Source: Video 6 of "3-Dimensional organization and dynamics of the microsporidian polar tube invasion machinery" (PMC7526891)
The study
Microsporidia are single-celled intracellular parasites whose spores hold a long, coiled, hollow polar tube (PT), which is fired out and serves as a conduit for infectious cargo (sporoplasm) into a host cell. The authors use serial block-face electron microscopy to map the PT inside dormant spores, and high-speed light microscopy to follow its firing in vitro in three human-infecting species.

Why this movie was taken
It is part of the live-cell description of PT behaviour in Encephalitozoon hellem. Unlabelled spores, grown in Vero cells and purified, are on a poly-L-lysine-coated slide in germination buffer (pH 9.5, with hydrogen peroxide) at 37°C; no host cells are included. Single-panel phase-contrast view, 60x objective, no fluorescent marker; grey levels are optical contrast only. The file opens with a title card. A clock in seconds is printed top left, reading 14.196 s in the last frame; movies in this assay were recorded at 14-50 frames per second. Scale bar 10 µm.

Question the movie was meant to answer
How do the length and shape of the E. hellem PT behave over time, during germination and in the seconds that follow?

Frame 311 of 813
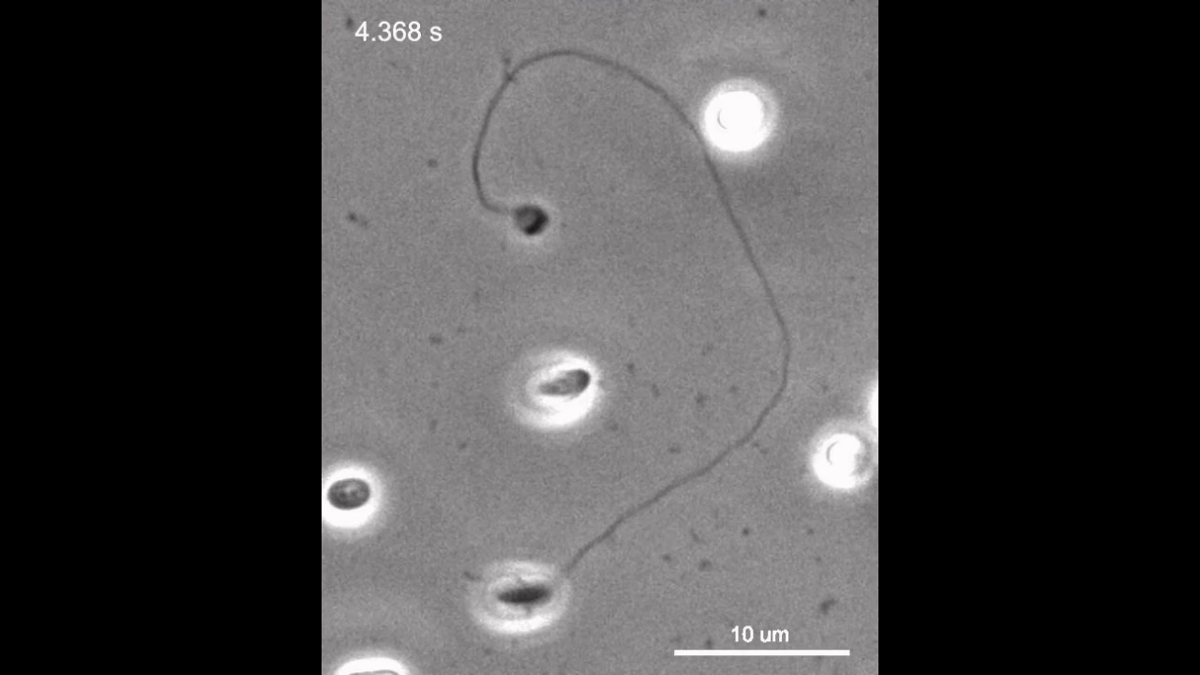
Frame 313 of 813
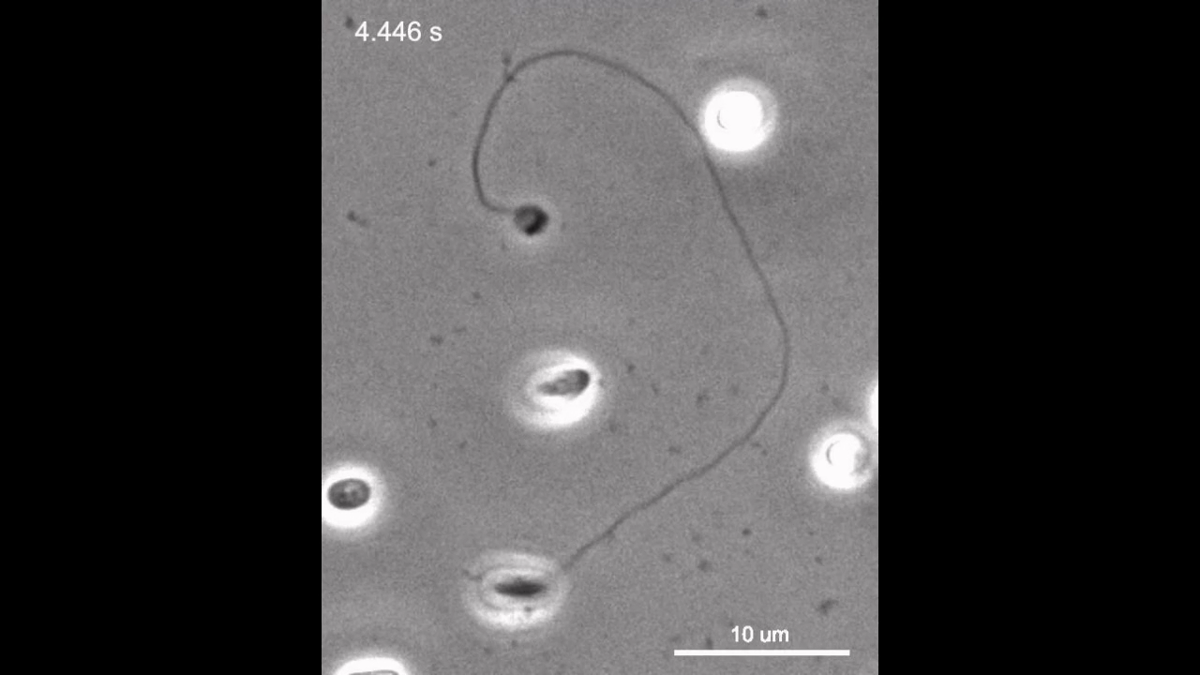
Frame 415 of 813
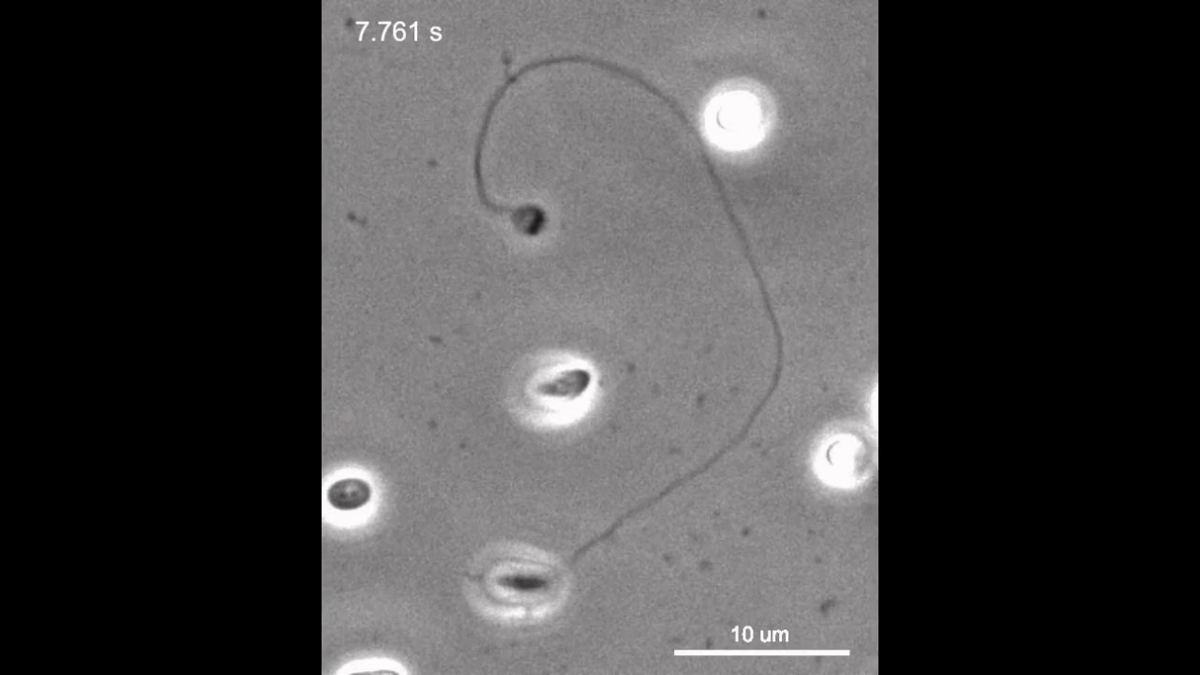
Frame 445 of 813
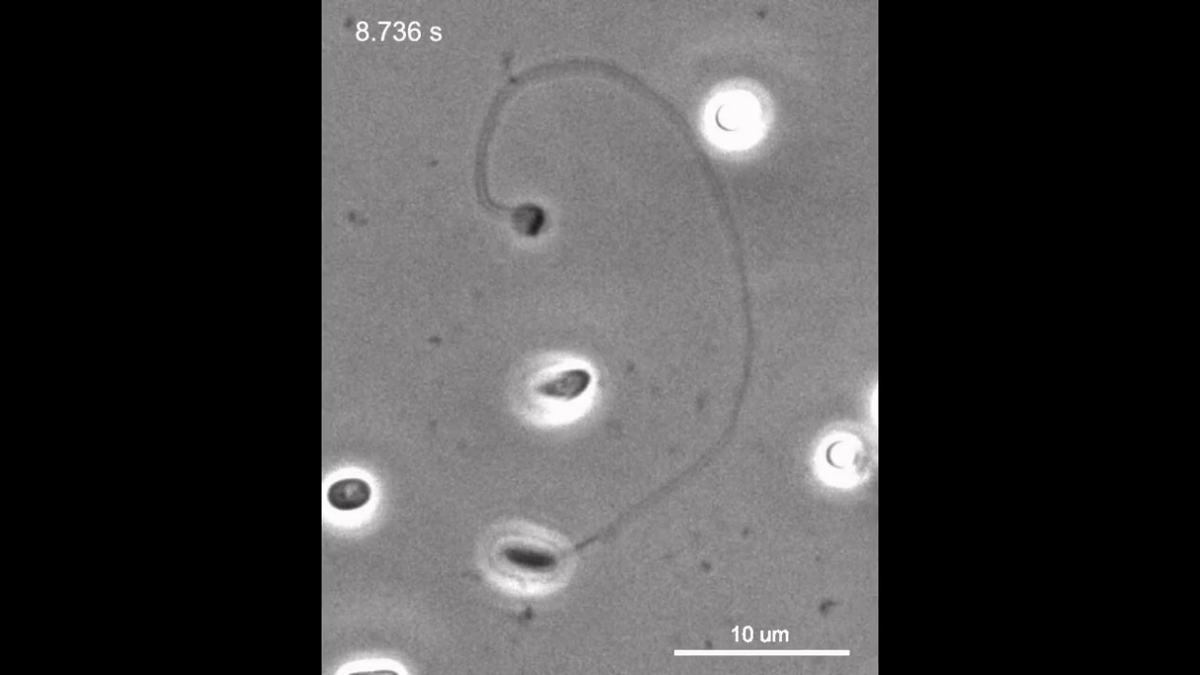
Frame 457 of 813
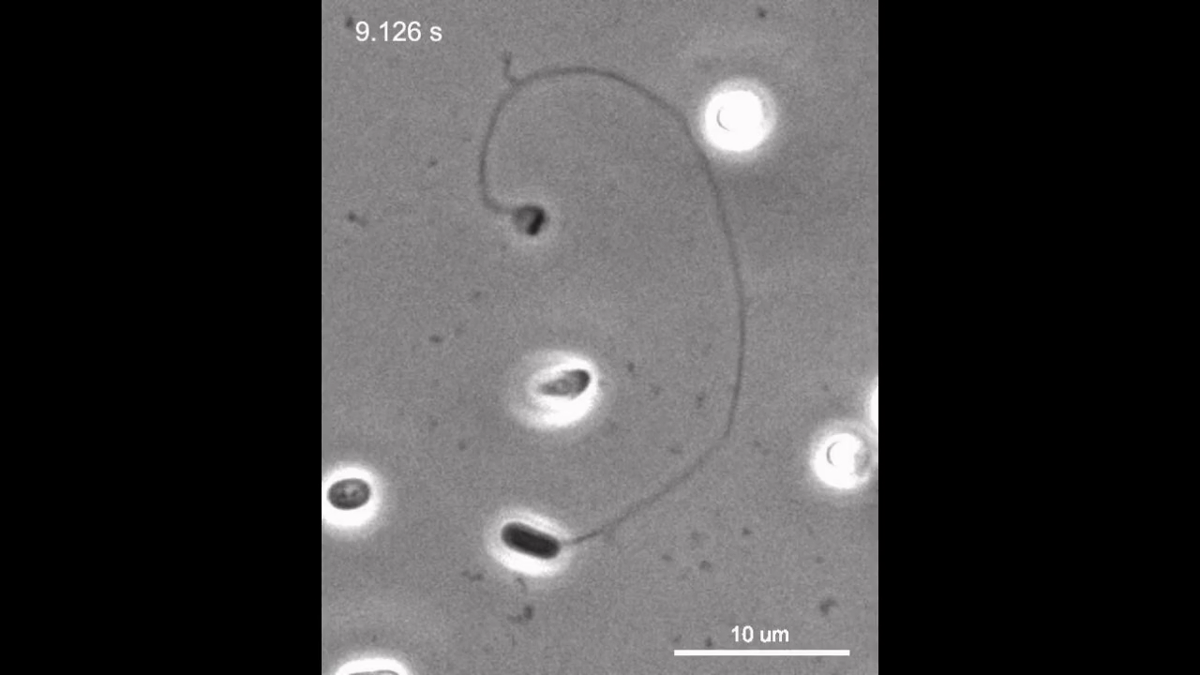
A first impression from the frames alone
Slow shortening pauses, speeds up seconds later, then slows again, and the burst overlaps a focus disturbance. Seen: after the recoil at about 1.1 s the tube hardly shortens until 4.4 s. It then creeps (about 1.5 µm in 3.3 s), loses nearly 3 µm in about 1 s around 8 s, and slows again before stalling near 13 s. Inference: a passive viscoelastic tube held only at its ends should shorten ever more slowly, so a late acceleration needs a gate. Possible gates are adhesion yielding under stored tension, a delayed change in the wall, or an outside disturbance. The neighbouring spores also change sharpness between about 7.1 and 9 s, so refocusing, flow or vibration may have broken weak contacts and set the timing. If so, the resting length may be intrinsic to the tube while the time course is largely set by the glass.

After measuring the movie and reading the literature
Fired parasite tube creeps, then suddenly recoils
In one filmed firing, the parasite's emptied tube shortened slowly for about seven seconds and then about ten times faster as stretches of tube, followed by the empty spore, shifted across the glass; a focus change came just before, so what set off the recoil is not settled.

The tests that would settle the cause, the same firing on non-stick glass and with focus locked, cannot be run from these movies. What follows rests on one tube followed for 13 s.

Microsporidia infect by firing a long tube and passing their contents through it. In E. hellem the emptied tube then shortens. The first reader saw this shortening pause, speed up and slow again, with a focus change overlapping.

The speed-up is real; the pause is not. The tube creeps at a constant 0.37 µm/s from 1.7 to 6.6 s, quickens slightly near 6.5 s, breaks sharply at 8.05 s (bootstrap 8.03-8.06), peaks above 4 µm/s and then follows one exponential to about 43 µm. Artificial blurring alters the length by only 0.1 µm.

The burst has an order. The lower bend breaks first, at about 7.95 s, then the side bulge at 8.15 s, the upper bulge at 8.29 s and the top at 8.83 s. The fired spore moves about 3 µm while its neighbours stay still, but it runs fast only after about 8.4 s, so it follows the tube. Both sides of a bead on the tube shorten. The simplest account is a stretched tube held by weak contacts with the glass, which yield and let it recoil. Movement and order are seen; tension and adhesion are untested. Against it, the bend had been drifting before 8 s.

The focus concern has grown stronger. Unfired neighbours change at 6.89 s and reach a second plateau within about 0.1 s of the break. A disturbance may have freed the contacts. Equally, the spore had been leaving focus since about 2.7 s, and someone may have been following it. In S4 a spore jump and a faster tube loss come with steady focus, and in S8 a spore jumps with steady focus, though no tube recoil was measured there. Spores in S3 and S5 do not jump, in short clips.

The paper reports shortening of 24% at 3 s, spread along the tube, with segments contracting at different times. Its figures give end points and sub-second curves: by eye 2 of 20 E. hellem tubes hold and then drop, 0 of 20 E. intestinalis tubes do. This tube lost only about 4% by 3 s and 24% near 13 s. For this tube, a 3 s reading would have caught the wait rather than the recoil. Whether that holds more widely is open. Later papers describe shortening or elasticity without these kinetics in the passages read.

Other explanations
1. Refocusing or vibration triggered the release (about 40%; compatible with adhesion yielding). For: focus changes at 6.89 s, before the break, and its second plateau is reached within about 0.1 s of the break. Against: weak speed-up at 6.46 s and spore slip at 4.4 s precede it; the fired spore was losing focus from about 2.7 s, so someone may have been following it; S4 and S8 spore jumps have no focus change. Test needed: repeat with locked focus; cannot be run.
2. Delayed wall change or active contraction (about 20%). For: the creep does not decelerate from 1.7 to 6.6 s. Against: local steps in sequence, exponential decay. Test needed: non-stick glass; cannot be run.
3. Tracing or defocus artefact (under 3%): blur bias 0.1 µm against a loss of over 9 µm.
4. Bulk flow (under 5%): field and neighbours do not drift.
5. Retraction into the spore (under 5%): both sides of the bead shorten; the authors also reject it.

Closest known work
Nearest: PMC7526891 (source, opened passages). Same: this tube's shortening, spread along its length, segments asynchronous. Left as new: a constant-rate creep, a break at 8.05 s, exponential recoil, ordered local steps and spore displacement, in one tube.
PMC10931468 (opened passages): V. necatrix tube shortens after cargo emerges; wall proposed to stretch and contract. No seconds-scale kinetics in the passages read.
PMC10468886 (review, opened passages): tube reaches maximum then rapidly shortens on sporoplasm release; calls it elastic.
PMC10942582 (opened passages): firing energetics; only the before/after length difference.
Frixione 1992 (A. algerae shortening): cited in a check, not opened. PMC10381864, PMC10229552: search results only.

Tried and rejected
My first reading, that the spore letting go starts the burst, was dropped: the lower bend breaks first and the spore runs later. The pause before 4.4 s was rejected. First tracing failed at 8.3-9.0 s, second was noisy after 10 s, third used. The last S4 frame's trace takes a small detour and is not relied on. The S8 neighbour region in a check missed the spore; redone in a check. Defocus and field drift as causes of the length change were rejected. A literature search on stick-slip release found nothing relevant.

